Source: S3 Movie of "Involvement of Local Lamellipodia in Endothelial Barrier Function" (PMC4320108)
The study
The authors film the actin cytoskeleton and cell junctions in living, confluent human umbilical vein endothelial cells (HUVEC), and compare this with measurements of how well the cell layer works as a barrier. They test thrombin, known to increase endothelial permeability, and other agents.

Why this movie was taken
It is a close-up of a small region where three cells meet, apparently cropped from the longer thrombin recording (S2 Movie). Cells express GFP-actin, shown in grey (brighter means more GFP-actin); it is incorporated into actin fibres. Thrombin (1 U/ml) was added at 60 min on the printed clock and not washed out. Fluorescence microscopy, single panel, one image every 15 s; the clock runs from 60.00 to 120.00 min. The two arrows at the start mark a cortical actin fibre that was present before thrombin. GFP fades during long recordings. No scale bar is visible in the supplied frames.

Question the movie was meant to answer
What do actin structures and cell edges do in this region over the hour after thrombin, and when?

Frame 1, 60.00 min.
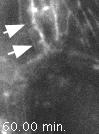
Three endothelial cells meet here in a confluent layer whose barrier depends on neighbours staying attached. In endothelium generally, VE-cadherin joins adjacent membranes and couples through catenins to actin. Cortical bundles along the border support the junction, stress fibres crossing the cell carry myosin II tension, and branched actin in lamellipodia pushes edges over gaps. Thrombin is known to cleave the receptor PAR1, raising calcium and activating RhoA and ROCK, which increases myosin contractility. The experiment asks how this shifts the balance between pulling and protrusion where three cells must stay sealed, a site probably vulnerable to opening.

At 60.00 min thrombin is only just being added, so this is effectively the resting state. The arrowed cortical fibre is intact, running as a continuous, GFP-actin-rich bundle toward the meeting point, where a fainter, more diffuse band continues along an adjoining edge. The cell beside the fibre also holds several roughly parallel bundles, probably stress fibres, so some tension-bearing actin predates thrombin. The large dim cell opposite shows few resolved fibres, though it may simply express less GFP-actin. No gap is evident, but because only actin is labelled, a dark area alone could not prove one, and junction integrity is inferred.

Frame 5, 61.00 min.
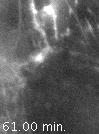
The cells rearrange actin locally within a minute of thrombin addition while the cortical fibre still holds, but this early activity cannot be credited to thrombin. On the edge adjoining the three-cell meeting point, the diffuse actin band condenses into a compact focus, faint at 60.50 min and brightening to 61.00. The same cells, filmed untreated over the previous hour, made equally strong brief foci along this border, so the focus may be a spontaneous ruffle folding back. A second cluster, beside the parallel bundles and next to a small dark, vacuole-like body, enlarges over the same minute and may be actin gathering on that vesicle. Elsewhere, thrombin strongly activates RhoC within 30 s in endothelial cells (PMC4857094), so early contraction is also plausible; GFP-actin cannot separate assembly from gathering.

The arrowed fibre remains continuous but becomes more kinked, probably because pull along it is now uneven. Nearby, a thin bundle loses its length and leaves a short curled remnant, suggesting that it detached or disassembled. No gap is evident.

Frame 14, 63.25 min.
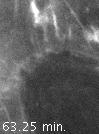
The cortical fibre is now coming apart, the first clear loss of a border structure that predated thrombin. From 61.50 min its segment nearest the three-cell meeting point thins and fades largely in place, and by 63.25 only faint strands reach the border, while the far portion becomes a short, thick, GFP-actin-rich stump. Gradual thinning favours filament disassembly or unbundling over a clean snap. The thickening stump suggests myosin is also drawing actin together there, as expected from RhoA/ROCK signalling, though myosin is not seen.

The focus on the adjoining edge disperses by 61.50 min, so it was a transient assembly rather than a lasting contractile node. Another cluster, which began to brighten at about 61 min, keeps growing to 63.25, most steeply after 62, along the border between the dim cell and the cell that holds the parallel bundles; remodelling is therefore patchy along one cell's edges. The curled remnant noted earlier becomes a short straight bundle, arguing against its simple disassembly.

The dim cell's border is better outlined, with a small dark notch near the meeting point, but actin alone cannot show whether the cells have separated.

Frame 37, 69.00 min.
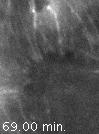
The margin near the meeting point is thinning or pulling back, but a through-opening is not established. The dark notch persists from 64.25 min and widens after about 66 into a band, by 67 to 69 darker than the dim cell beyond it as well as the cell above. Even at its darkest the band keeps more than half of the dim cell's signal, and patches just as dark lay at this border early in the untreated recording of the same cells. Thin, actin-poor cytoplasm therefore explains it at least as well as exposed substrate. Along this margin the smooth actin outline gives way to tapered strands pointing toward the band, perhaps retraction fibres or tethers still holding the neighbours.

The thick stump thins into a narrow bundle with a bright knot, so its thickening was transient. The cluster on the upper cell's border with the dim cell fades by half by 66 min and is nearly gone by 68, too locally for GFP fading alone. The bundle beside the stump stays bright and extends faintly toward the margin, while another bundle forms in the lateral cell, pointing at its border. Tension is probably shifting from edge-parallel support to bundles pulling on the junction, as RhoA/ROCK signalling would predict. No protrusion clearly covers the dark band.

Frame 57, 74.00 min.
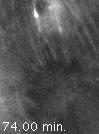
The cells' margins stay thin near the meeting point, and a similar thinning now spreads along the lateral cell's border. The dark band persists but shifts toward the dim cell, and from about 71.5 min a darker strip extends along that cell's edge with the lateral cell. Both still carry well over half of the dim cell's signal, so retraction of an overlapping margin or actin-poor cytoplasm fits better than a full opening. Fine strands still reach toward the band, and several are longer by 74.00, consistent with tethers stretched between separating cells or thin bundles in a flattened margin.

Actin in the upper cell becomes more concentrated: the knot on the remnant of the arrowed fibre swells from 71.5 min, probably as myosin gathers filaments, though local assembly could do the same. The neighbouring bundle loses its bright head and most of its extension by 72.25, then nearly ends where the brighter cytoplasm stops, perhaps at an adhesion. The lateral bundle fades, so its pull on the border, if any, was brief. No advancing lamellipodium is evident.

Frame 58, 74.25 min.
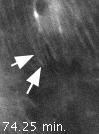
The cells hold nearly the same arrangement over these 15 s, so the thinned zone near the meeting point is neither visibly widening nor closing on this timescale. Two arrows now point along the thin actin strand that runs down to the side of the dark band. The background does not explain them, so they are not evidence of a new event. This strand was already present at 74.00 min and looks slightly fainter now, a change too small to call disassembly. It could be a tether or retraction fibre still under tension, or a weak bundle at the edge of a cell; actin alone cannot distinguish these.

In the upper cell, the actin knot stays compact and its bundle still runs toward the margin. The neighbouring bundle still shows a trace of extension beyond the brighter cytoplasm. No cell edge visibly advances across the dark band.

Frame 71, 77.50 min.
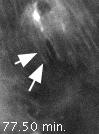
The upper cell keeps gathering actin and assembles stress fibres while its margin is probably being drawn apart. The knot on the remnant of the original cortical fibre swells and brightens from about 74.5 min, the bundle leading from it toward the margin then thickens, and a diffuse actin haze spreads around them by 77.50. Gain against expected GFP fading points to recruitment or assembly, probably with RhoA/ROCK-driven myosin compaction, though local cell thickening could add signal. The neighbouring bundle weakens, but long parallel bundles become clearer across the rest of the upper cell, as expected elsewhere from about 10 min after thrombin (PMC4750094, in aortic endothelial cells).

Below the knot, a dark slit between two thin strands lengthens and deepens, most clearly from 76 min. The strand along one side now lines up with the knot's bundle, suggesting a path for tension to the margin. The slit could be a narrow gap between tethers or very thin cytoplasm; it still carries more than half of the dim cell's signal. The arrowed strand sharpens around 76 to 76.50, then fades, and shifts slightly toward the upper cell, fitting weak retraction. No advancing lamellipodium is clear.

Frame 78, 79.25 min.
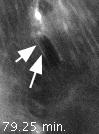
The opening beneath the upper cell widens abruptly, probably because strands holding it together give way. The slit changes little until 78.50 min, with fine strands still inside it; these are lost from about 78.75, and by 79.25 one broad dark space lies between the arrowed strand and the brighter strand opposite. Slow loading followed by rapid widening fits tethers releasing under tension, and strengthens the case for a real gap over thinned cytoplasm, though actin alone cannot prove it.

Over the same half minute, the bundle below the knot loses its sharp lower end, and a diffuse actin patch with a small bright focus appears at the head of the gap. The bundle's filaments have probably recoiled or been dismantled after losing their anchorage, although new assembly at the freed margin could look similar. The knot itself persists, smaller. The arrowed strand now borders the gap, more like a cell edge than an isolated tether. No ruffling edge crosses the space, so resealing is still not evident.

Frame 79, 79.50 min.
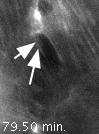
The opening keeps growing fast, gaining about three-quarters or more in area over these 15 s, so the release that began at about 78.75 min is in full progress. It widens mainly on the arrowed side and at the head, where the dark space becomes broader and more rounded, reaching up to the actin patch below the knot. The strand opposite the arrows does not measurably move, so that edge is holding. A rounded head fits a free margin that has lost its tethers and is being drawn back by the actin behind it. The space is also darkening, which favours a real gap over thin cytoplasm.

The arrowed strand loses its sharp line and becomes a faint, broken streak in nearly the same place. It may be slackening or unbundling after release, but fibres elsewhere also look softer, so a slight focus shift could contribute. The arrows have moved more than the strand, so their displacement does not measure retraction.

The knot persists, with actin still concentrated between it and the gap, either contracting or reassembling. No lamellipodium crosses the space.

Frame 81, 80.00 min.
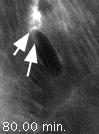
The gap between the upper and lateral cells goes on opening, and it does so one-sidedly. Its head moves further toward the knot, its arrowed side widens into the lateral cell's margin, and its lower end reaches toward the dim cell, adding roughly another three-quarters to its area. The strand on the opposite side stays fixed. The wider view of these cells shows that this strand is the upper cell's own edge, backed by the parallel stress fibres running beside it, so adhesions at the ends of those fibres probably anchor it while the less reinforced margin gives way. The space is also darker and more uniform, which favours exposed substrate over thin cytoplasm.

Over the same 30 s, the loose actin haze below the knot draws in and brightens, forming a compact mass with a bright cap at the gap's head by 80.00. Compaction as the margin withdraws suggests RhoA/ROCK-driven actomyosin contraction, though new assembly or cell thickening could add signal. The arrowed strand is now only a faint fragment with dim material along that margin, too weak and static to call a lamellipodium, so resealing is not evident.

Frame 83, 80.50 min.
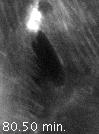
The gap keeps enlarging, but the growth has moved from its head to its lower end and the side the arrows marked. The head stays just below the upper cell's actin mass, while the lower end advances little by 80.25 min and then clearly toward the dim cell by 80.50. The last of the arrowed strand, still a faint line along the margin at 80.25, is mostly lost as that margin withdraws and becomes ragged. Remaining attachments there are probably giving way, whereas the opposite edge, still lined by a thin actin strand, holds.

Meanwhile the knot and the cap at the gap's head merge into one dense actin mass, now too bright to show internal structure. Filaments freed from the margin are probably being gathered by actomyosin contraction, although local assembly or thickening of the retracted cell could contribute. This build-up could later supply actin for protrusion, but that is a guess: no lamellipodium yet enters the gap.

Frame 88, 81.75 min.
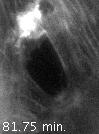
The cells probably begin to switch from retraction to protrusion at the head of the gap. The gap first makes its last large jump: by 81.00 min it is about three times its 80.00 area, having widened on the formerly arrowed side and lengthened toward the dim cell; it peaks around 81.25 and then starts to shrink slightly. Its margin becomes rounder and smoother, with a thin actin line along part of it, suggesting that the remaining tethers have released and edge tension is spreading more evenly. The upper cell's edge still holds.

From 81.00 the dense actin mass spreads outward. Its fringe looks ruffled by 81.25, and by 81.50 a fan-shaped sheet with a curved front spans the gap's head, with dimmer material ahead of it. This is the first convincing candidate for a lamellipodium, probably Rac- and Arp2/3-driven branched assembly. The mass straddles the border where upper and lateral cells meet and also spreads over the lateral cell's side, so which of them protrudes is not resolved. Blebbing or folding of a thick retracted edge could look similar. Advance into the gap is still small, so closure has not been shown.

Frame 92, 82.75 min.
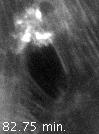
The cell at the gap's head now appears to be protruding into the gap, which strengthens the case for a lamellipodium; the open area has fallen by about a fifth from its peak. From 82.00 min the dense actin mass loosens into separate foci, while GFP-actin builds up at the gap's head. There a small focus beside the edge that has held grows into a broad band by 82.75, with a dimmer, fringed sheet ahead of it that covers space empty a minute earlier. Probably the contracted network is being dismantled and its subunits reused in Arp2/3-driven assembly, but transport of existing filaments could look similar. The band may be a ruffle or a contractile arc behind the leading edge.

A second actin arm extends down the formerly arrowed margin from 82.25, so protrusion or ruffling may also reach along the gap's lateral side. The dim material ahead of the earlier fan has mostly gone, so that part of the advance did not last. The lower end still creeps slightly toward the dim cell: resealing has probably begun, but only locally.

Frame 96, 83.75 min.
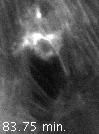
The cell at the gap's head is now clearly extending a lamellipodium, and resealing advances measurably from there. From 82.75 min the dim fringe grows into a rounded sheet at each step, and by 83.75 it covers roughly a quarter of the gap's earlier length; the open area is down about 40% from its peak. The dense band behind it stays nearly in place and narrows into an arc, while a brighter rim appears at the front. This fits Arp2/3-driven assembly at the leading edge ahead of a contractile arc. A bleb rebuilding its cortex could also look rimmed, but the advance over a minute is slow for one.

The older foci mostly fade as the sheet grows, consistent with subunit recycling. The held strand, which is the upper cell's edge, now shows through the sheet, with GFP-actin on both sides. Either the lateral cell's lamellipodium overlaps the upper cell, or the upper cell is spreading past its own edge bundle; actin alone does not decide. Elsewhere, such junction lamellipodia overlap the neighbour and form new VE-cadherin contacts there (PMC7815704).

Near the dim cell, darker slits appear between fine strands beside the gap: that margin may still be thinning while the head closes.

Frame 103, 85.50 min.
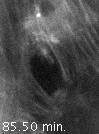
The lamellipodium at the gap's head stalls and loses most of its actin but gives back little ground, while a new protrusion probably begins at the opposite end of the gap. The sheet barely advances by 84.00 min, its bright part narrows by 84.25, and by 84.50 it is reduced to an oblique ridge, which persists as a thin tongue beside the held edge. The open area rises only by about 5% or less, because dim, actin-poor material, probably thin cytoplasm, still covers the rest of the head. Such assembly followed by actin loss is typical of junction lamellipodia elsewhere (PMC7815704).

The contractile arc fades over the same period, first on the formerly arrowed side and last near the held strand. While the older knot remains bright, this is too local for GFP fading and suggests network disassembly, perhaps as myosin pull relaxes.

At the lower end, a faint patch seen from 84.00 grows into a rounded, rimmed sheet by 85.50, slightly shortening the gap. It probably belongs to a different cell, so more than one cell may now contribute to closure. Most of the gap remains open, and the slits beside it persist.

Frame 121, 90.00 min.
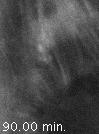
The cells now close the gap, probably mainly by spreading sheets across it. The lower protrusion does most of the work: its front advances from about 86 min, and actin-containing cytoplasm also fills the space beside the held strand. Only a small pocket remains at 89.25, and no clear opening by 90.00. The sheet at the head contributes less, with a focus bearing short spikes at 87.00 and a bright crescent at 89.25, probably renewed Arp2/3-driven assembly. Uneven fronts and no bright encircling ring favour lamellipodia over purse-string contraction.

The old knot fades by 87.00 and the slits near the dim cell fill, suggesting that contraction is easing here; parallel stress fibres persist across the upper cell, so the relaxation may be local. Thrombin is still present, and recovery probably reflects shutdown of PAR1 G-protein signalling, which beta-arrestin-1 desensitises (PMC13091039). The held strand drifts into the gap by only about a tenth of the gap's former width, so closure did not depend on pulling that edge inward. The last frame is softer, which could hide a tiny hole, and actin cannot show whether VE-cadherin junctions have reformed.

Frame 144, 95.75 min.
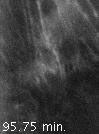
The cells keep the former gap covered and rebuild a nearly continuous actin bundle along the border. The actin focus at the head brightens by 91.00 min, stretches beside the held strand by 92.00 and becomes a curved rim farther down by 93.00, then fades. This forward travel suggests a last lamellipodium or ruffle, probably Arp2/3-driven, sweeping over the former gap. Sharper focus at 91.00 shows a narrow darker rim around it, but this is no darker than the covered area at 90.00 and far brighter than the gap was, so it is more likely thin cytoplasm than a remaining hole.

Meanwhile a bundle runs down along the border, reaches the held strand's head in a diffuse patch by 93.00, and joins it into one nearly unbroken line by 94.75. Filaments laid down by protrusion are perhaps being bundled and aligned by moderate myosin tension, replacing the cortical support lost after thrombin. A second cluster beside this bundle peaks around 93.00 and disperses, although a faint spiky patch returns near the meeting point at 95.75. Junctional reattachment remains inferred.

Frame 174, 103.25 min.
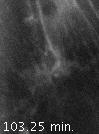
The cells consolidate the new border bundle while short-lived actin bursts continue beside it, and no gap visibly reopens. At 97.00 and 98.25 min the upper segment ends in a thick knob, slightly offset from the lower one, so the joining I reported by 94.75 was incomplete. The knob narrows as the segments align from 99.50, and by 103.25 they form one smooth curve. Moderate myosin tension and crosslinking are probably merging and straightening filaments, restoring cortical support.

A bright cluster flares on one side of the upper bundle at 98.25, another on and across it at 99.50; both are gone by 100.75, too quickly for stable fibres. In endothelium generally, brief Arp2/3-driven border lamellipodia renew VE-cadherin contacts; local contraction could look similar. At the three-cell meeting point, a rounded sheet spreads toward the dim cell by 102.00, then condenses into a hooked band. Ruffling has therefore not simply subsided: protrusion probably maintains this vulnerable site.

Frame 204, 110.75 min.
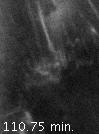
The cells keep the former gap covered with a persistently active lamellipodium while the border bundle is remodelled rather than simply consolidated. At the three-cell meeting point, the hooked band loosens after 104.50 min into a broad, ruffled actin sheet, which by 108.25 has a brighter rim toward the dim cell and then develops shifting ridges and foci. It turns over without advancing much, suggesting that Arp2/3-driven assembly is balanced by retraction or disassembly, perhaps renewing overlap between neighbours.

The lower part of the bundle fades into this sheet, leaving a straighter upper segment with a splayed end. The smooth curve I reported at 103.25 was therefore not a lasting endpoint; tension probably now runs from the upper bundle into the meshwork. A focus on that bundle brightens from 105.75, peaks around 107.00 and is gone by 108.25, leaving the bundle intact, so it was a local burst of assembly or contraction. Actin also gathers at two more distant sites by 109.50. No gap visibly reopens, although junction strength remains unknown.

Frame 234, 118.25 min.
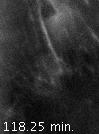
The cells extend the border bundle back toward the three-cell meeting point as protrusive activity there quiets but does not stop. The upper segment's splayed end persists through 114.50 min, sometimes as a compact tuft. The bundle then reaches farther into the sheet, and by 118.25 it forms a longer, gently curved line with a faint continuation below. Branched filaments are probably being bundled and aligned under moderate myosin tension, though sliding of the existing bundle could contribute.

Within the sheet, an actin focus brightens by 113.25, weakens by 115.75 and then gives way to small scattered foci. The sheet's margin creeps slightly toward the dim cell while dimming, suggesting slower Arp2/3-driven turnover; GFP fading or softer focus may exaggerate this. The more distant band disperses by 114.50, so it was transient.

The dark round body beside the upper bundle is the vacuole-like structure that has sat in the upper cell since the start, so it is not a new opening. The original gap does not visibly reopen, although thrombin is still present.

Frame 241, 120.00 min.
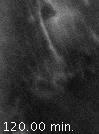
The cells end the hour with the former gap still covered, but the border bundle's link to the three-cell meeting point remains unstable. Its faint lower continuation blurs from 119.00 min and is largely lost by 119.50, leaving the upper segment ending in a slightly splayed tip above a diffuse actin patch that spreads sideways. The extension I reported at 118.25 was therefore not lasting: filaments there are probably still exchanging between bundle and branched meshwork, although softer focus may exaggerate the loss.

The sheet's margin barely advances, so assembly and disassembly look roughly balanced. Farther away, an actin cluster peaks at 118.50 and disperses by 119.00, another brief local burst. The vacuole-like body beside the upper bundle is unchanged.

With thrombin still present, this region has moved from cortical fibre loss and opening to lamellipodial coverage and a new, incomplete border bundle. Coverage is well supported; restored VE-cadherin adhesion and barrier function remain inferred.

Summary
Endothelial cells keep a sealed layer by balancing junction-coupled actin tension against protrusion. In this region, that balance tipped toward separation and then recovered, with thrombin still present. Local actin clusters changed within a minute, much as they had before thrombin, and the cortical fibre thinned and broke up between about 61.5 and 63.25 min. A dark band then developed near the three-cell meeting point from about 64 to 69 min, but it kept over half of the dim cell's signal and was probably a thinned margin rather than a hole. Parallel stress fibres became clearer in the upper cell from about 72 min.

The strands inside the slit were lost at about 78.75 min. A gap opened abruptly between the upper and lateral cells, tripled in area between 80.00 and 81.00, and peaked near 81.25, while actin at its head condensed into a dense mass, probably by RhoA/ROCK-driven myosin contraction. That mass spread from 81.00, and a lamellipodium advanced by 83.75; it lost most of its actin by 84.50 but kept most of its ground. A second sheet from the gap's opposite end then did most of the closing, and no clear opening remained by 90.00. A new border bundle formed but was still being remodelled at 120 min, beside continuing ruffles.

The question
The movie answers the question partly. It clearly shows the order of actin and edge changes in this region: cortical fibre loss by 63.25 min, a thinned margin from about 64, a large opening from 78.75 to about 81 (80.50 shows it well), protrusion from about 81.5, and coverage by 90.00. The 120.00 frame shows a new but incomplete border bundle.

It does not show whether VE-cadherin junctions broke or reformed, or whether barrier function recovered. Thrombin is the likely cause: the companion recording of the same cells in the untreated hour before shows border actin bursts and dark patches but no comparable gap. However, part of that recording is out of focus, and this is one site without a parallel untreated control. RhoA/ROCK, Rac and Arp2/3 involvement is inferred.

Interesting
1. The large gap opened about 15 min after the cortical fibre was lost, when fine strands disappeared within half a minute. Residual tethers may set when a weakened border fails. The timing is clear; the tether role is moderately likely. Laser-cutting single strands while imaging VE-cadherin and membrane would test it.

2. The first lamellipodium grew beside the contracted actin mass, which loosened as the sheet formed. The cell may recycle contracted actin into protrusion. The sequence is clear, but recycling is a guess, and which of the two bordering cells protruded is unresolved. Photoactivatable actin in the mass would show where its subunits go, and Arp2/3 or ROCK inhibition at this stage would test the mechanism.

3. The gap opened one-sidedly: the upper cell's edge, backed by parallel stress fibres, stayed fixed while the lateral cell's margin withdrew, and closing sheets arose at the head and the opposite end. The fixed edge drifted inward by only about a tenth of the gap's width during closure. It may be anchored by adhesions, so closure depends on cells spreading beside it. I am confident of the asymmetry, less so of the cause. Paxillin imaging, traction-force microscopy and differently labelled neighbours would test it.

